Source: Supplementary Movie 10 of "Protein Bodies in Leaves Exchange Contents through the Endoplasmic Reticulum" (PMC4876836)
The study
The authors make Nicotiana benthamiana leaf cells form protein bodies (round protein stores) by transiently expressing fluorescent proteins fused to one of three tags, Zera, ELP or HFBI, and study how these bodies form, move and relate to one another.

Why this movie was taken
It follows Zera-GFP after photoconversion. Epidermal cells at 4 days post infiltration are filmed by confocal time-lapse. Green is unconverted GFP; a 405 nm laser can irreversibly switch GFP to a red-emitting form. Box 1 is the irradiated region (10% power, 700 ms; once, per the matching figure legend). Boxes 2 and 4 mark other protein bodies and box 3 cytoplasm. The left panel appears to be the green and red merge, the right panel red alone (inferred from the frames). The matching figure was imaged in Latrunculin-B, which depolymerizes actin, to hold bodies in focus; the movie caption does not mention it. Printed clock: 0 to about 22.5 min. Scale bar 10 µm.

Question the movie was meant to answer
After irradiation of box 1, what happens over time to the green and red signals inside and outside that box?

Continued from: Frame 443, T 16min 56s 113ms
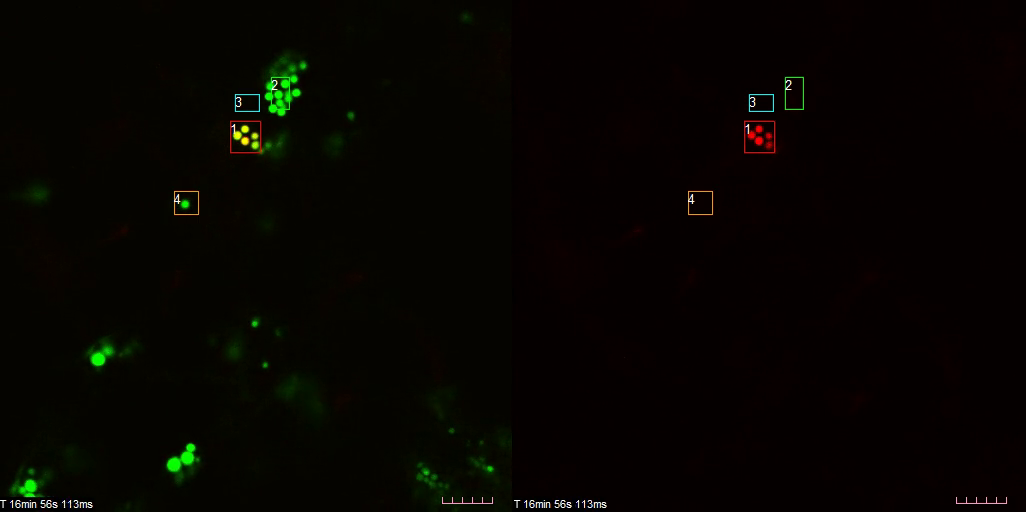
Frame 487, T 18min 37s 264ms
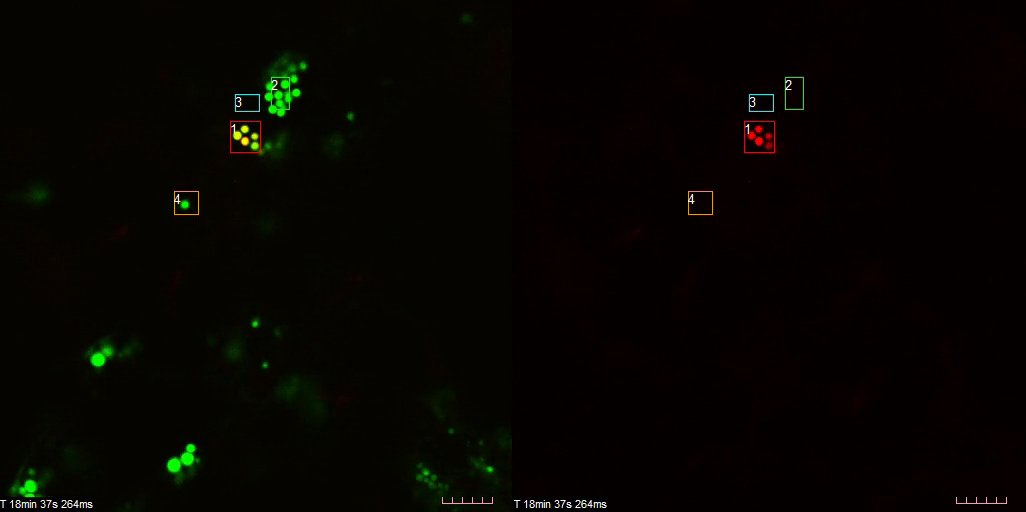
The marked bodies change little over these 101 s, about 18.4 minutes after the pulse. The upper body loses a further 6% of its converted Zera-GFP, the two small ones only 2 or 3%, and the left and central ones none. Boxes 2, 3 and 4 show no converted form, and the unmarked bodies hold their signal and position.

The difference between neighbours is now the clearest feature. Measured where neither form is saturated, the lowest small body has little more than half the converted share of the central body, only two or three micrometres away, and that gap has widened since the pulse, when it was about three quarters. Free exchange within the group should pull those shares together, so even close neighbours do not mix quickly with one another. If replacement is responsible for the losses, each body is trading with a large unconverted pool at its own pace; if bleaching is, it is acting unequally.

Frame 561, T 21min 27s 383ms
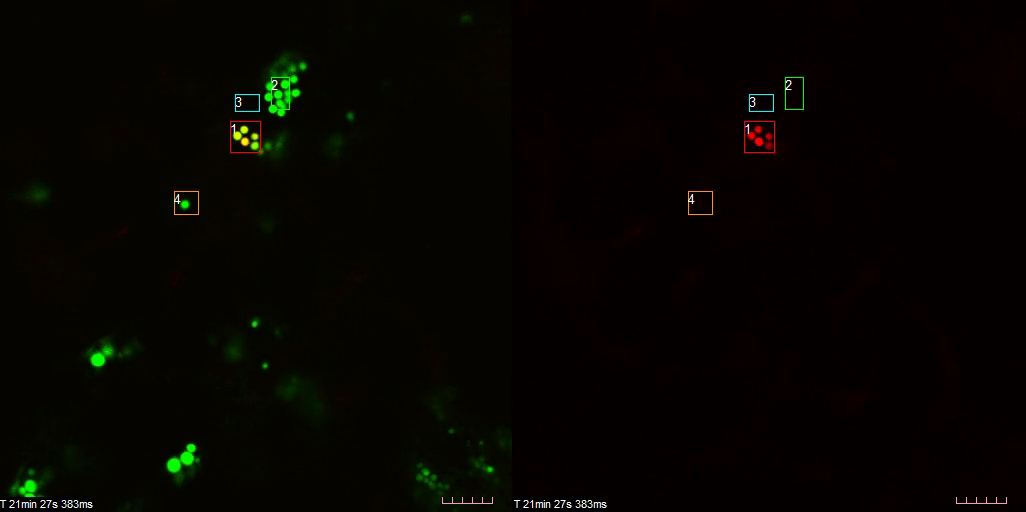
The converted share continues to slip in some bodies over these 170 s. About 21.2 minutes after the pulse, converted Zera-GFP is down another 8% in the upper body and 5% in the left one, and only 2 or 3% in the two small bodies, while the central body holds steady and keeps the strongest mark. The decline is slow but cumulative: compared with the first minute, the lowest small body is down to about half of its converted signal, the other small body and the upper one to about 60%, and the central one to nearly 90%.

Slow replacement by unconverted Zera-GFP through the ER could cause it, but so could bleaching of the converted chromophore by repeated scanning. Steady unconverted signal in unmarked bodies does not exclude bleaching, because the two chromophores can fade at different rates. A slight focal shift also contributes in the upper body, whose unconverted signal has begun to dim too.

Boxes 2, 3 and 4 still show no converted form, so any escaping protein is too dilute to detect. The bodies remain separate and in place, and any exchange is slow.

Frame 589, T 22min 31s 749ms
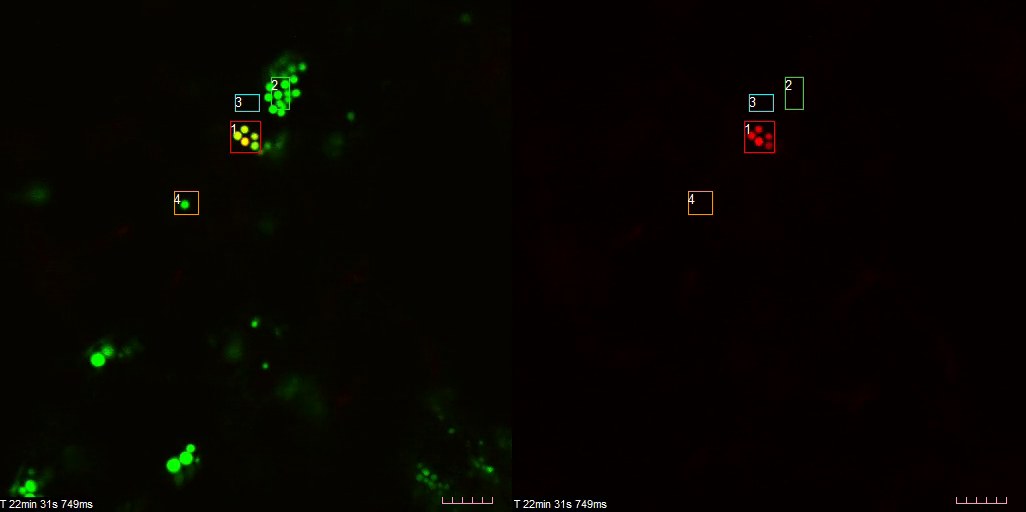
The protein bodies end the recording still marked, but with less converted Zera-GFP than just after the pulse. Nothing further changes in these last 64 s, too short an interval for so slow a trend. About 22.3 minutes on, the central body keeps nearly 90% of its converted signal, the left one about three quarters, the upper and one small body about 60%, and the lowest small body about half; near-saturation early on means the true losses in the brighter bodies could be larger. None of the converted form is detectable in boxes 2, 3 or 4.

Much of the marked protein therefore stays where it was converted, probably because Zera self-assembly holds it there, although poor connection to the ER would look the same. The lost share points either to slow replacement through the ER or to bleaching of the converted form. Unconverted signal in box 1 has varied much as it has in unmarked bodies, so it does not by itself show refilling. Separating these would need measured intensities in unsaturated bodies, with an ER marker to show whether the bodies connect.

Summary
These leaf epidermal cells store Zera-GFP in dense protein bodies, where Zera self-assembly, known from other work, probably holds most molecules. At 0 and 9 s every body carries only the unconverted form. By about 11.5 s the 405 nm pulse has partly converted the five bodies in box 1. For the first minute their converted signal is stable.

From then on the converted form declines slowly and unevenly, without recovering. Up to about 4 minutes the small bodies dim in both forms, as unmarked bodies do when focus slips. After that their converted signal keeps falling while the unconverted one holds or rises. By 22.5 min the central body keeps nearly 90% of its early converted signal, the left one about three quarters, the upper and one small body about 60%, and the lowest small body about half. Boxes 2, 3 and 4 never show detectable converted protein. Bodies stay put to within about half a micrometre, as in the authors' Latrunculin-B movie and unlike their untreated one, so actin was probably depolymerized here too.

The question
Inside box 1, converted signal appears within one scan, then falls over 22 min by roughly a tenth to a half depending on the body, so the balance shifts toward unconverted Zera-GFP. Unconverted signal drops at the pulse, by about 15 to 25%, part of it a focal change shared with box 4; its later rises and falls largely follow those of unmarked bodies, including a step at about 8.2 min, so true refilling is not shown. Outside, boxes 2 and 4 keep unconverted signal apart from these shared changes, box 3 stays nearly dark, and none gains converted signal. The nearest faint body, about a micrometre outside box 1, has a weak trace from the first scan, probably stray light at the beam's edge, with no lasting increase.

Rapid, large exchange is therefore excluded. In the authors' HFBI and ELP movies converted protein reaches neighbouring bodies within minutes, though those were irradiated repeatedly and this one apparently once. The same group reports that Zera bodies do exchange, but much more slowly, and credits disulfide bridges between Zera molecules (PMC5425386). The slow loss here fits that, but bleaching of the converted form by repeated scanning would look similar, and escaped protein diluted over the ER would go unseen.

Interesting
1. Neighbours lose their mark unequally: the central body stops losing converted signal after about 11 min while the lowest small one, two to three micrometres away, falls to about half. Bodies scanned alike should bleach alike, so they may differ in ER connection or core density; saturation, depth and light dose could also contribute. Moderate confidence in the difference, low in the cause. Test with unsaturated ratio traces, a fully converted field as a bleaching control, an ER marker and single-body pulses.

2. Apparently touching bodies, such as the three large ones far from box 1, stay round and separate for 22 min. Separate membranes or solid-like cores could prevent fusion. Moderate confidence that they stay separate, low on the cause. Test by electron microscopy, and by bleaching half a body to measure internal mobility.

3. Body size and brightness differ between regions: some clusters hold a few large, bright bodies, others many small, dim ones. Local expression level or age might set size, although focal depth contributes. Confident of the difference, unsure of its cause. Test with z-stacks, cell outlines and a co-expressed dose reporter over several days.

